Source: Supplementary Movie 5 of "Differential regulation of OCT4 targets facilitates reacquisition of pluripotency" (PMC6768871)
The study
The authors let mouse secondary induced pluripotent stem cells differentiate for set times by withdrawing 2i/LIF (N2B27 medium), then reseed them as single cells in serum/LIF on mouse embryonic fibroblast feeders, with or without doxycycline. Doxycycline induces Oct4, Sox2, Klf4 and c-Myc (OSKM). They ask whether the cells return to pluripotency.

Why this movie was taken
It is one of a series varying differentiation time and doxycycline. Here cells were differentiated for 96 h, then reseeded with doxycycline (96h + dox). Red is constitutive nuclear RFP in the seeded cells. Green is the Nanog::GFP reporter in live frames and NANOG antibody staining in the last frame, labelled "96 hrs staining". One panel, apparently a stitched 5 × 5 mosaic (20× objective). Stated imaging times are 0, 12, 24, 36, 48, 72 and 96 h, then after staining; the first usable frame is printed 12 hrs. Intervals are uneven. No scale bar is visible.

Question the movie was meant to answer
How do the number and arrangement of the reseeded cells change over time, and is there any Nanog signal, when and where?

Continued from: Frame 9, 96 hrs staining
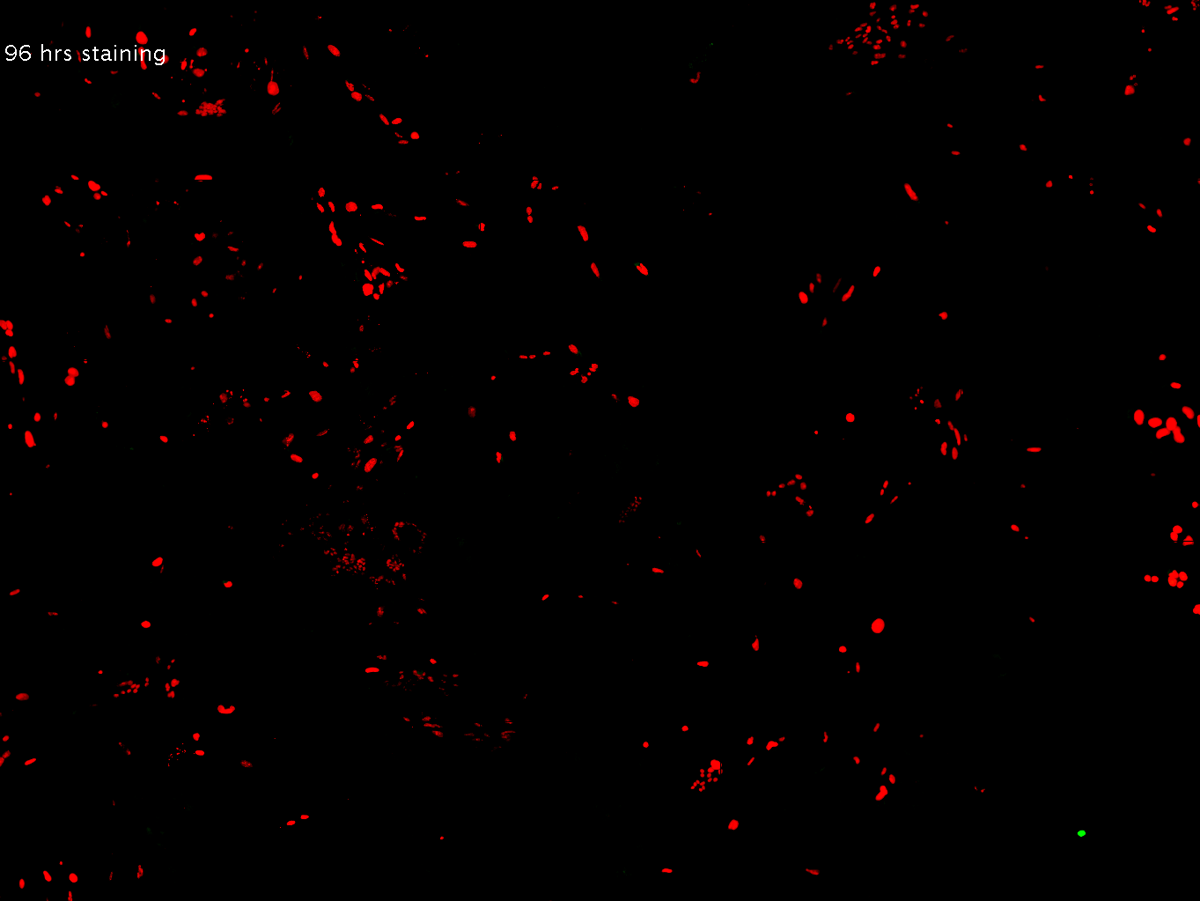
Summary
Naive pluripotency is a self-sustaining network of Oct4, Sox2, Nanog and partners; withdrawing 2i/LIF lets it collapse. Here, cells differentiated for 96 h were returned to serum/LIF on feeders while doxycycline drove OSKM, and Nanog::GFP would report renewed Nanog expression. At 12 h RFP nuclei were mostly single, paired or in loose groups. From 12 to 48 h distinguishable nuclei rose by about three-quarters, less than one doubling, probably through division, while migration and adhesion reshaped groups. By 48 h the population was diverging: the top-edge group reached nearly twenty close-set nuclei, another packed group grew left of centre, and other cells formed chains or stayed dispersed. Total nuclei fell about 15% by 72 h, with at least one bright cell group apparently fragmenting, then held level to 96 h, while the top-edge colony grew to the high thirties and the group left of centre became a denser colony. After fixation the colonies remained, but about 30% of RFP objects were gone, mainly isolated round nuclei, probably washed away. The cells survived and selectively proliferated without visible Nanog.

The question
RFP nuclei rose from about 510 at 12 h to about 910 at 48 h, then fell to about 770 at 72 and 96 h; scattered cells gave rise to a mixture of small compact colonies, shifting chains and isolated cells. These are estimates, because focus, brightness and overlap affect counts. No Nanog::GFP is detectable in any live frame. After staining, the only bright signal is one isolated spot at lower right without RFP, probably debris or antibody aggregate. Thus no RFP-marked colony visibly regained NANOG, though weak expression is not excluded. The companion movies provide positive controls: cells differentiated for 0 or 48 h and given doxycycline make larger colonies with strong reporter and NANOG signal. Without doxycycline, the 96 h cells show no sustained rise in number, with fewer nuclei at 96 h than at 12 h, and nearly all lack Nanog signal; one colony, faintly reporter-positive early, grows into a bright NANOG-positive mass. Doxycycline may therefore have helped expansion, but it did not produce visible Nanog return here; one field of each, with different seeding, cannot settle its effect.

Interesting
Colony growth is separated from Nanog reactivation. The top-edge colony went from about ten nuclei at 24 h to nearly twenty at 48 h, then needed about two more days to double again. Its cells could be partially reprogrammed or simply proliferating differentiated cells. I am confident of the growth, less so of its slowing, since the colony reaches the field edge. Staining for E-cadherin, SSEA1, endogenous Oct4 and lineage markers, with EdU, would help.

Some cells have large nuclei and stay isolated, while colony cells have small, crowded nuclei. One isolated nucleus enlarged in place by about 70% between 72 and 96 h and stayed attached through fixation. Large nuclei could mark polyploidy, senescence or mere flattening. The size difference is clear; its cause is uncertain. DNA content, senescence-associated β-galactosidase and p21 measurements, with transgene levels, would separate these.

Left of centre, small RFP bodies form knots and a ring that persists through fixation. The ring could surround an epithelial cavity or be chance spacing, and some of the smallest bodies could be nuclear fragments, as in the speckled cluster that appears at 72 h and is nearly gone by 96 h; confidence is low. Confocal imaging of ZO-1, podocalyxin and laminin, with cleaved caspase-3, would test for a polarised lumen or for death.

